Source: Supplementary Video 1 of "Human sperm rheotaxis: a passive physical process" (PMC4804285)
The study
The authors film motile human sperm, purified by swim-up from healthy donors, in a thin film of low-viscosity medium (mHTF) at room temperature. A micropipette on the dish bottom, driven by a syringe pump, makes a flow of about 90 µm/s. They track head angle, flagellar beating and, in other movies, calcium, to ask whether sperm respond to flow by active sensing or passively.

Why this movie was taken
To show individual sperm and their flagella under flow. Left panel: brightfield, no stain or fluorescent marker. Right panel: motion history, in which successive sperm silhouettes are overlaid and older ones fade (fading time 3 s in the paper's figure); here recent silhouettes appear bright on black. The red arrow, labelled flow direction in the first frame, points right. Brightfield videos were taken with a 20x objective at 30 frames per second; playback speed is not stated. There is no clock or scale bar in the frames shown, and it is not stated when in the movie the flow is on.

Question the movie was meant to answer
How do the swimming direction and flagellar beating of sperm behave over time in fluid flow?

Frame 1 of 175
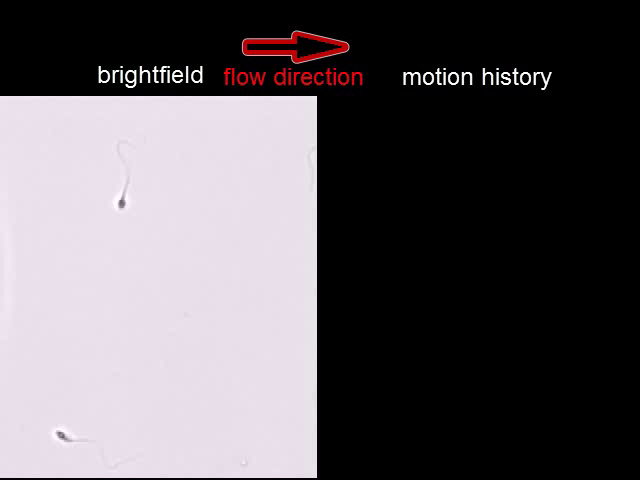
Each human sperm is a self-propelled cell: a compact head carrying the paternal genome, a mitochondria-rich midpiece, and a long flagellum. Dynein motors slide the axoneme's microtubule doublets against one another, and that sliding becomes bending waves that travel toward the tail tip and push the cell head-first. Known from other work, sperm tend to gather near surfaces, where flow is slower at the wall than above it. This shear can swing the tail downstream and leave the head facing upstream, giving rheotaxis, which may help guide sperm in the oviduct. The experiment asks whether that turn needs active sensing, such as a calcium signal that reshapes the beat, or follows passively from hydrodynamics.

At the start, the sperm do not share a heading. One cell lies across the flow axis, with its flagellum curved into a hook near its tip, while the other already has its head roughly upstream and a bent flagellum trailing downstream; part of a third flagellum enters at the downstream edge. The bends fit active beating, but one frame cannot show beating, swimming or whether flow is on, and the motion history is still empty. The crosswise cell is the useful test, because it has a turn left to make.

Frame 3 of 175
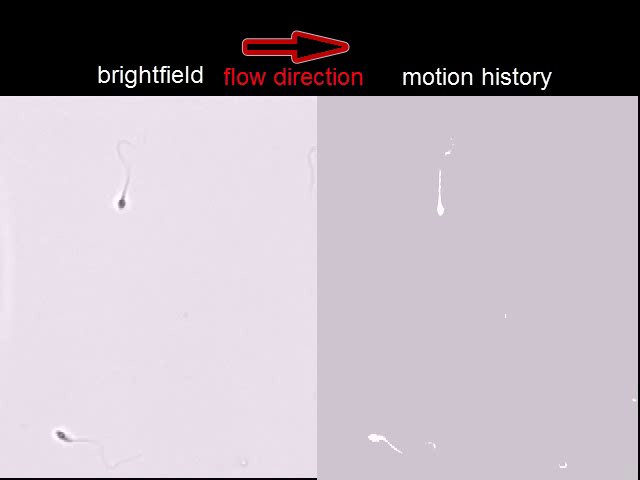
The sperm cannot yet be judged still: the brightfield image over these frames is the same exposure repeated, so its unchanged poses say nothing about swimming, beating or flow. The crosswise cell and the roughly upstream-facing one are simply shown again.

The motion history now holds its first silhouettes, and these do carry new information because they do not match the brightfield poses. Each head sits slightly farther along its own head-first direction, and the proximal flagellum lies at a different angle to the flow axis in both cells. If the silhouettes come from a slightly later moment, this is probably dynein-driven bending carrying each cell forward while the midpiece and head rock with the beat. The order is not certain, so this is a hint of active beating, not proof. The distal flagella appear only as fragments, probably because the thin tail is too faint to be outlined, so these gaps do not mean the tail has stopped.

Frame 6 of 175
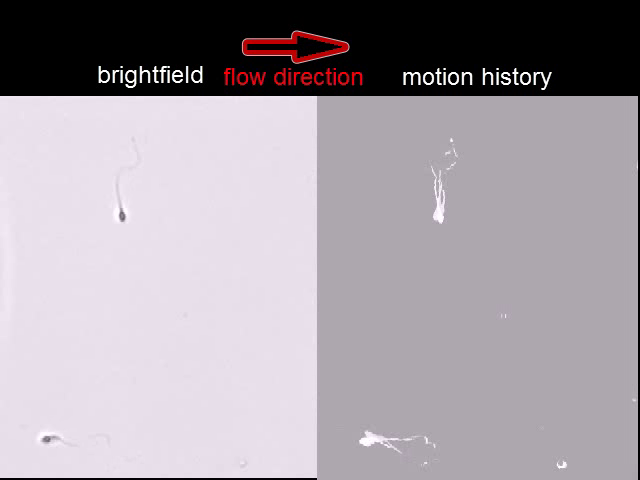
Both sperm are now clearly swimming under their own power. Each has advanced head-first by more than a head length, one across the flow axis and the other upstream. Their flagella change shape from frame to frame. The crosswise cell's hook gives way to bends of changing shape, and its proximal tail swings from one side of the head to the other, fitting dynein-driven waves that rock the head as they push it. The poses in the first silhouettes now appear in brightfield, which confirms that the motion history ran slightly ahead and that the earlier hint of beating was right.

The crosswise cell has neither turned upstream nor visibly drifted downstream; its tilt is no more than beat-related rocking. Flow may therefore be off, or too slow at its depth to show in so short a time. The other cell's upstream progress continues the heading it already had, so it is not yet evidence of rheotaxis. The third flagellum has left the field.

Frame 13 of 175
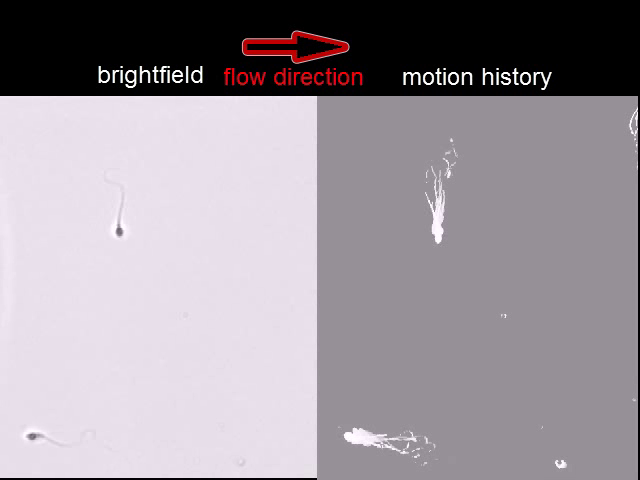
Both sperm keep swimming straight on their original headings, as expected when flagellar bends to either side roughly balance. The crosswise cell's proximal tail swings to one side and back as its head counter-rocks. Its stacked silhouettes fan out behind the head on both sides of a nearly straight path, with the narrowest spread near the head. This fits a stiff midpiece and bends that grow toward the tip. The short pauses in brightfield are repeated frames, not pauses in the beat.

The crosswise and upstream-facing cells advance equally far, about one and a half head lengths. An appreciable current should slow the upstream swimmer and carry the crosswise one downstream, yet that cell has shifted slightly upstream, if at all. Nearby particles barely move, though one may be stuck to the dish. Flow is therefore probably off or very weak at the cells' depth, making this effectively a baseline of undisturbed swimming.

A looped trace newly appearing at the downstream edge of the motion history is probably another sperm's flagellum.

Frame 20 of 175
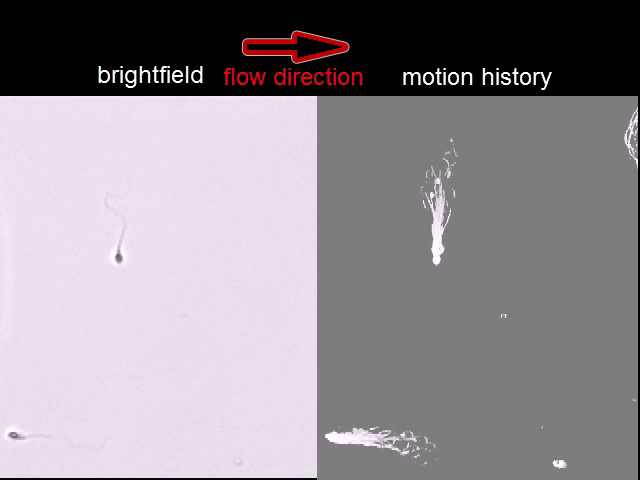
Both sperm continue head-first on their original headings, with no sign of rheotactic turning. The crosswise cell gains a little over two head lengths and the upstream-facing cell slightly less. A current could slow the upstream swimmer, but it should also carry the crosswise cell downstream, and that cell stays on its line. The difference is therefore more likely cell-to-cell variation or beat phase, and flow still appears negligible at their depth.

The beat is probably not confined to one plane. Midway through, the crosswise cell's flagellum looks shortened and ends in a dark dot, as if the distal tail were pointing along the line of sight, then its full curved length returns. The heads also alternate between dark and pale-centred, which fits a flattened head rolling, though focus changes could contribute. Rolling would help average out sideways bias and keep the path straight.

A curved flagellum briefly enters brightfield at the downstream edge, supporting the earlier reading of the looped trace as another sperm beating there.

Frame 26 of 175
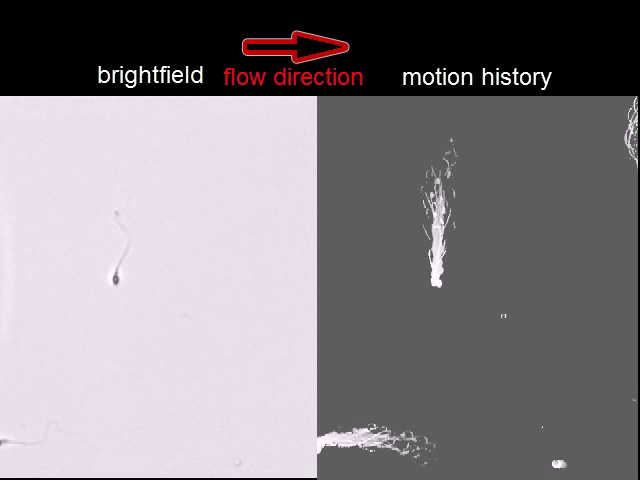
The crosswise sperm keeps propelling itself across the flow axis, covering nearly two head lengths on an almost unchanged line, about its earlier pace. It has neither turned upstream nor been carried downstream, so its beat still behaves as in still or very slow fluid. Its flagellum again looks shortened and ends in a dark dot midway, lengthens, then shows a dot near its tip at the end. That recurrence strengthens the case for an out-of-plane beat with rolling, rather than a chance focus change.

The upstream-facing sperm reaches the upstream edge, with its head now partly out of view. Its head swings sideways, back and out again, so its slight tilt is probably mostly beat-related rocking. Its forward gain looks smaller, but without downstream drift of the crosswise cell this is weak evidence for flow. Its exit will leave the crosswise cell as the main test of rheotaxis.

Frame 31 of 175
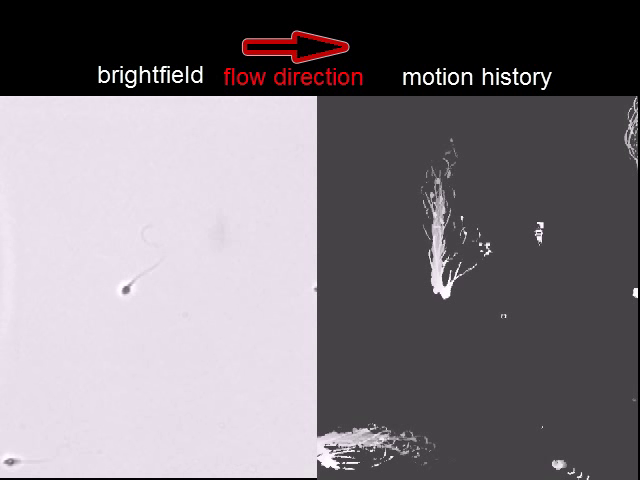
Flow has probably just reached the cells, and the crosswise sperm is starting to turn. A free particle that had barely moved during the baseline, creeping slightly upstream if anywhere, reverses within a frame or two, accelerates downstream by more than a head length in one frame, and leaves the view; a blurred object also appears in midfield. This supports the earlier reading that flow was negligible. A smaller speck stays put, so it is probably stuck to the dish.

The crosswise sperm first continues forward, then its head shifts downstream while its proximal tail swings downstream much farther than in its earlier rocking. Its head now points obliquely upstream. Known shear behaviour offers a passive explanation: faster fluid above the wall pushes the tail more than the head. Beat phase may add to this single large swing, so the turn needs to persist.

The upstream-facing sperm keeps its heading but is displaced about two head lengths sideways and slightly downstream, back into view. The departing particle also veers that way, so local flow probably runs obliquely here. Both flagella keep changing shape, so beating continues through the onset.

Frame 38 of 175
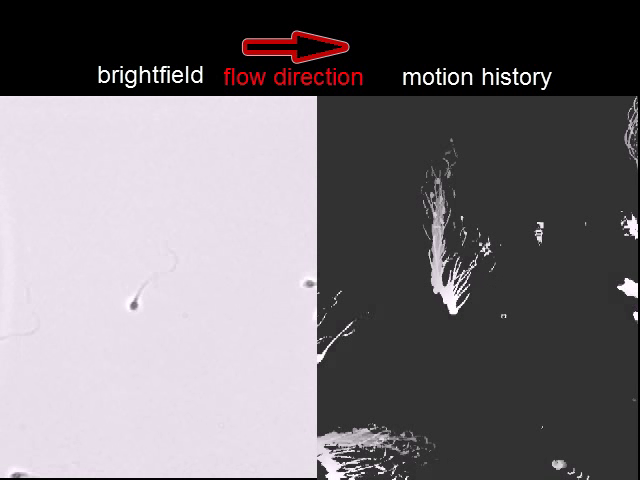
Flow is now carrying the sperm while they keep swimming, and the first cell's turn is persisting. Out-of-focus material, probably above the cells' plane, rushes downstream at more than a head length per frame, several times a sperm's swimming speed, while the sperm themselves drift far less. This fits the steep slowing of flow toward the wall that shear turning needs. This material leans to the opposite side from the earlier departing particle, so the current probably fans out from a source upstream.

A flagellum enters tail-first from the upstream edge with its head still out of view. Sperm swim head-first, so this cell is probably facing obliquely upstream and being swept backward.

The formerly crosswise sperm keeps its head obliquely upstream but shifts slightly downstream and across the flow, as its own thrust combines with the current. Its tail still rocks, but only on the downstream side of the head instead of to both sides, so the turn was more than one beat. Its bends keep changing without an obvious pause, which allows passive reorientation but cannot rule out subtle active steering.

The original upstream-facing cell is pushed sideways and mostly out of view. Another sperm's head edges in from downstream, probably swimming against the flow.

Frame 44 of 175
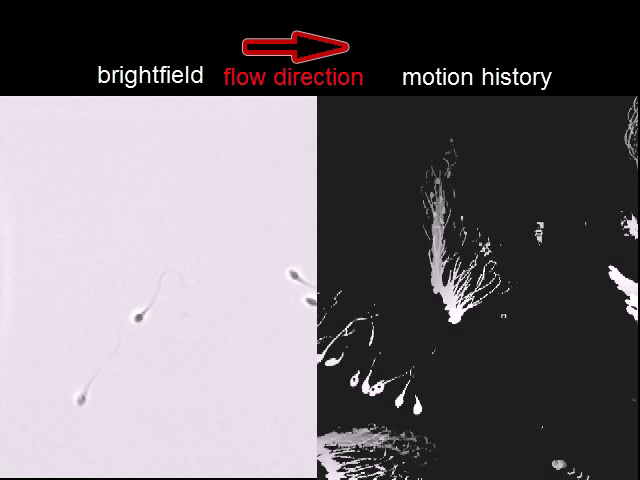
The flow now sorts the sperm by how well their thrust offsets the current. The cell entering tail-first is indeed head-upstream: its head appears after its flagellum, and it is swept several head lengths downstream and across the flow, fastest early on. It still bends its tail, so it is probably beating but losing ground, either higher in faster fluid or as a weaker swimmer.

The formerly crosswise sperm nearly holds station, creeping across the flow with little downstream drift, so its swimming roughly cancels the current at its depth. Its head swings almost fully upstream midway, then returns to oblique. Its tail stays on the downstream side, so the turn persists but is not complete. Bending continues without an obvious pause, as passive shear alignment would allow.

At the downstream edge, one sperm makes modest upstream progress and a second head enters. Their shared upstream orientation fits rheotaxis, though their earlier headings are unknown. The original upstream-facing cell has left the field.

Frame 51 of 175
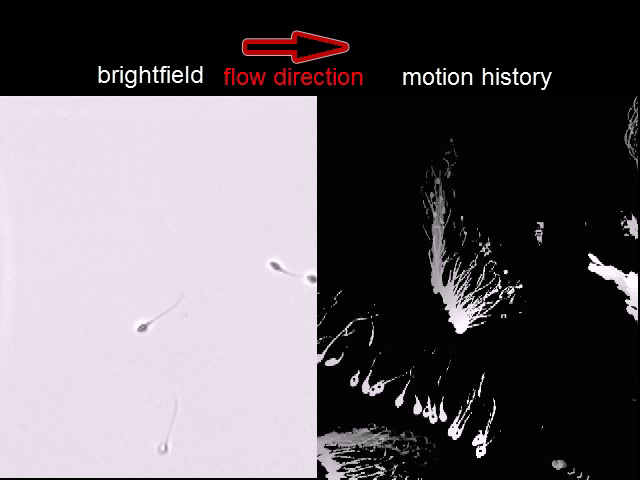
The same current gives different paths because each sperm's thrust is set by its heading and its height above the wall. The cell swept in from upstream is still carried several head lengths downstream and across the flow. It rocks between oblique and crosswise, mostly crosswise here, so its thrust adds sideways travel but does little to oppose the current. Its head is often paler and its tail fainter than those of its neighbours, so it probably lies outside their plane, which fits a cell higher up in faster fluid. Shear may differ there, which could explain why it is not held firmly upstream.

The formerly crosswise sperm creeps about a head length across the flow and only slightly downstream. Its tail still swings only on the downstream side, averaging about 40 degrees from straight downstream as in the previous interval, so the turn is held but does not clearly advance. Bending continues without an obvious pause.

At the downstream edge, the leading sperm gains nearly two head lengths upstream, while its neighbour moves mainly across the flow. Both shift to the opposite side from the first two cells, so a single oblique current cannot explain all the sideways motion; different headings, or flow fanning out from the pipette, could.

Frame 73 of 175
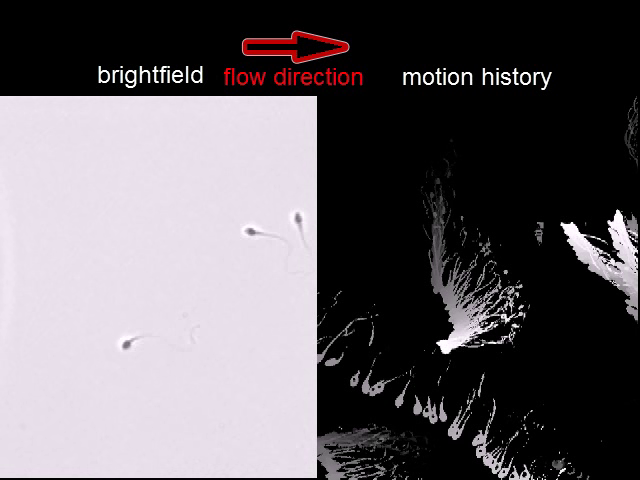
The formerly crosswise sperm is now swimming upstream. Its turn has resumed slowly, with its tail averaging about 30 and then 20 degrees from straight downstream, and its thrust now more than offsets the current at its depth: its small downstream drift stops early in the interval, then it gains over a head length upstream while still slipping across the flow. Its tail keeps swinging by about as much as at baseline. A gradual turn over many beats, without an obvious pause or change of beat, is what passive shear alignment predicts, though subtle steering remains possible.

The leading sperm near the downstream edge also advances obliquely upstream, by more than two head lengths. Its neighbour rocks between upstream and crosswise and travels mostly across the stream, so alignment is uneven.

The swept cell swings back to an oblique upstream heading, so its crosswise spell was part of its rocking, not a lasting loss of orientation. It still drifts downstream and fades as it leaves the field, showing that flow was still on early in this interval. With no clear drifting particle afterwards, weakening flow could also contribute to the upstream gains.

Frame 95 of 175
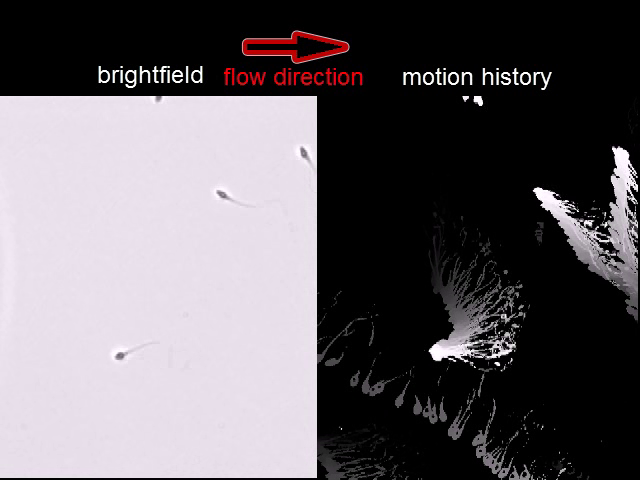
The formerly crosswise sperm completes its turn early in this interval, and the current now nearly cancels its thrust. From the start its tail no longer rocks only on one side of the flow axis: it bends past the axis repeatedly and swings back, averaging almost straight downstream throughout. Its heading has therefore rotated by about a right angle since flow arrived, although single strokes, including the last one, still leave it briefly oblique. Rotation slows to almost nothing once the tail trails downstream, as shear alignment predicts.

Despite continued bending, this sperm gains less than a head length upstream and slips about one across the flow, far less than it covered at baseline in a shorter time. That argues against the weakening flow suggested earlier. Its head still alternates between dark and pale-centred, so rolling probably continues without an obvious change in beat.

The leading downstream sperm keeps advancing obliquely upstream. Its neighbour still travels mostly across the flow while rocking toward upstream and back. Another head appears at a lateral edge, its heading unclear.

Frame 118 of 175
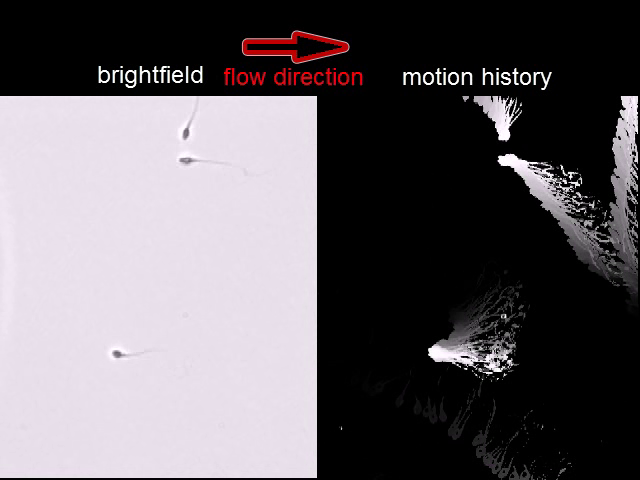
The formerly crosswise sperm keeps the upstream heading it reached in the last interval. Its tail bends to both sides of a line running nearly downstream, with the same swing as around its old heading at baseline, though the average now leans slightly past the axis. It ends within about a quarter head length of its previous position and has almost stopped slipping across the stream, so its thrust balances the current. A stable heading with an unchanged swing is what passive shear alignment predicts, though this does not exclude sensing.

Heading also explains a contrast between two nearby cells. The leading sperm, tail mostly downstream, advances about three and a half head lengths upstream and as far across. The newcomer enters head-first across the stream and is carried about two head lengths or more downstream, so flow is still on. Its drift slows while its tail leans downstream, perhaps the start of a similar turn.

The lagging neighbour exits across the flow, still rocking between oblique and crosswise; its earlier tilts toward upstream were probably part of the beat rather than a turn.

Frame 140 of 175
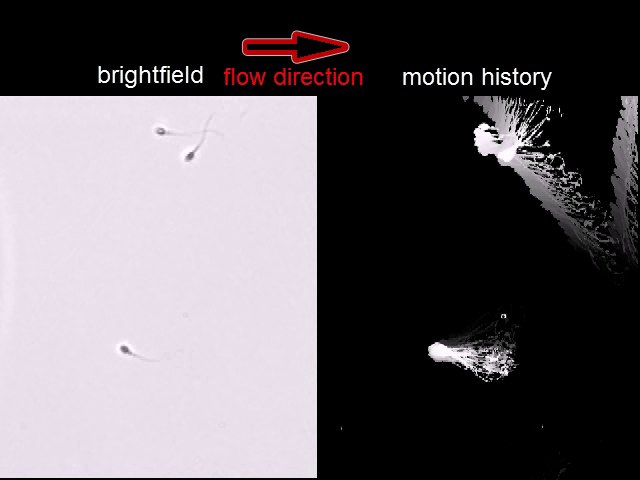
A second sperm now appears to be making the rheotactic turn. The newcomer that entered head-first across the stream still rocks, but its tail swings increasingly downstream, leaving its head obliquely upstream. Its downstream drift has nearly stopped as it advances about two head lengths across the flow, probably because more thrust now opposes the current. Midway, the leading sperm's head passes against the newcomer's head and its tail then slides by, so contact or disturbed fluid could contribute. The newcomer's tail had already begun to lean downstream before they touched, so contact may only have helped.

The leading sperm itself now lies close to the flow axis, yet it keeps travelling sideways, so the current probably pushes it toward the lateral edge. The formerly crosswise sperm holds station within about a head length, its tail averaging slightly past the downstream axis, opposite to its earlier lean. This could be overshoot, but flow fanning out from the pipette explains both the lean and the leader's sideways push, and agrees with the diverging drift of the particle and blurred material at flow onset. Bending and intermittent tail-tip dots persist, so stable alignment needs no obvious change in beat.

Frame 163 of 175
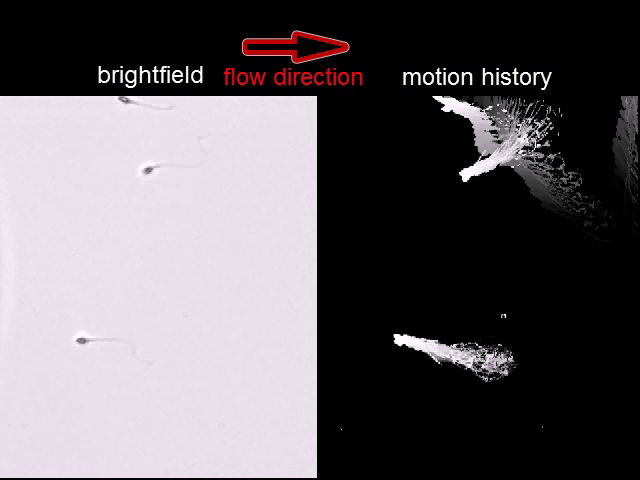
Flow has probably weakened sharply or stopped, so the sperm's thrust now moves them along the headings they gained in the current. The formerly crosswise sperm holds station briefly, then sets off abruptly and advances about four head lengths upstream, at roughly four-fifths of its baseline speed. The leading sperm speeds up upstream soon afterwards while its sideways travel drops, as expected if the current that pushed it aside has gone. The newcomer gains upstream speed more gradually, partly because it is still turning. These near-simultaneous changes favour a change in flow over separate changes in beat, although no drifting particle confirms it. The silhouettes now stack behind the head along the path, as at baseline, instead of fanning from one spot.

The formerly crosswise sperm does not return to its old crosswise heading. That fits passive turning, since nothing in still fluid would rotate it back, but it does not exclude sensing. The newcomer's tail now trails further downstream after it separates from the leader, so its turn has persisted. All three tails keep bending without an obvious pause, so the upstream gain needs no visible change in beat.

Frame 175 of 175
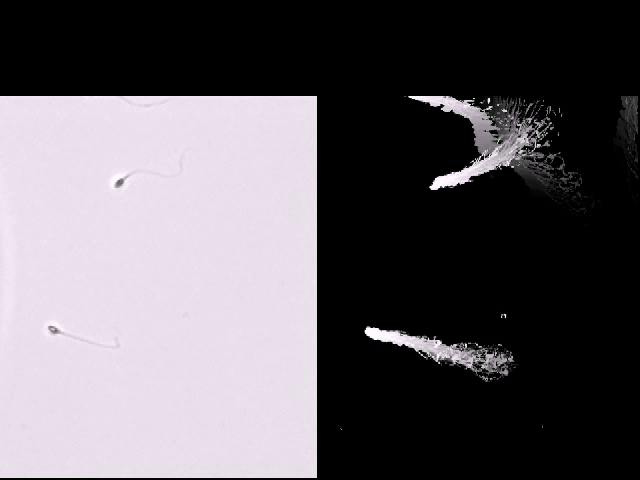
The sperm keep swimming on the headings they acquired in the current. The formerly crosswise cell and the newcomer each gain roughly three head lengths upstream at similar, steady rates, with no downstream slip. Their speeds are close to those of the two cells swimming before flow arrived, so little current can be opposing them. This supports the earlier inference that flow has weakened or stopped, although no free particle confirms it. The leading sperm swims out of view, leaving only its tail visible.

Both remaining cells follow nearly straight lines, each slightly oblique to the flow axis, so turning has largely ended along with the current. Their headings converge upstream, as expected if each had aligned to flow fanning out from the pipette. The leader's heading was less well aligned with such a fan, so the pattern is not complete.

Both remaining tails keep bending, and intermittent tip dots suggest continued rolling. Overall, the movie shows gradual reorientation, then persistence, without an obvious change in beat. That favours passive shear alignment, but without calcium data or full waveforms it cannot exclude active sensing.

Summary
Human sperm swim head-first because dynein-driven bends travel along the flagellum. No clock is shown, so times are frame numbers; silhouettes fade over about 78 frames, so if that is the paper's 3 s the movie runs near 26 frames per second. In frames 1–28, one cell swam straight across the flow axis and another upstream, with negligible current at their depth. At frames 28–31 flow probably arrived: a nearly motionless particle was swept away, and the crosswise cell's tail swung downstream. This cell's tail then went from about 90 degrees to the flow axis to about 40 by frames 38–51, 20 by 61–73, and 0 from about frame 75. It held that heading, with its thrust roughly cancelling the current, until about frame 147. Known near-wall shear torque, pushing the tail more than the head, could produce this turn (PMC4031982). Responses varied: one cell was swept downstream (38–59), one advanced obliquely upstream, one kept travelling mostly across the stream, and a newcomer turned around frames 115–163. From about frame 147 flow had probably weakened or stopped, and the remaining cells swam upstream on their acquired headings at near-baseline speed to frame 175.

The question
The movie answers partly. Swimming direction is the clearer part: the crosswise sperm kept its heading before flow (1–28), turned upstream within about 45 frames (30–75), held that heading (75–147), and kept it as flow probably weakened (147–175). The newcomer made a similar turn, but other cells did so less or not at all, so alignment is common rather than universal here. Flagellar beating continued throughout. In the crosswise cell, the swing of the proximal tail (about 10–15 degrees) and its bending (spread 9–12 degrees) stayed alike before, during and after the turn. The same bending measure was about 86 degrees in a chemically stimulated, hyperactivated sperm from the same study. This favours passive reorientation without a switch to hyperactivated beating. Beat frequency and distal waveform are not resolved at this frame rate, calcium was not imaged, and flow timing is inferred, so subtle active steering remains possible.

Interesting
First, flagella repeatedly showed dark dots while heads alternated between dark and pale-centred, before, during and after flow. Rolling probably continued, and in bull sperm rolling straightens paths and promotes rheotaxis (PMC8387022). I am moderately sure; focus changes could contribute. High-speed three-dimensional imaging before and during flow would test it.

Second, aligned sperm may have read the local rather than the average current. Drifting material diverged at flow onset (28–35), and two turned cells at different lateral positions ended leaning to opposite sides, as flow fanning out from a pipette predicts; the leading sperm fits less well. By contrast, the swept cell kept rocking between oblique and crosswise (41–57) and often looked out of focus, so it was probably at another height, in faster fluid. I am moderately sure of the fan, less of the height. Tracking height and heading against tracer-measured flow would test both.

Third, the leading sperm's head passed against the newcomer's during its turn (about 122–130). Contact may have aided the turn, but the newcomer's tail was already leaning downstream, so flow alone could suffice. I am unsure, since this is one encounter. Comparing paired encounters with isolated cells, with and without flow, would test it.

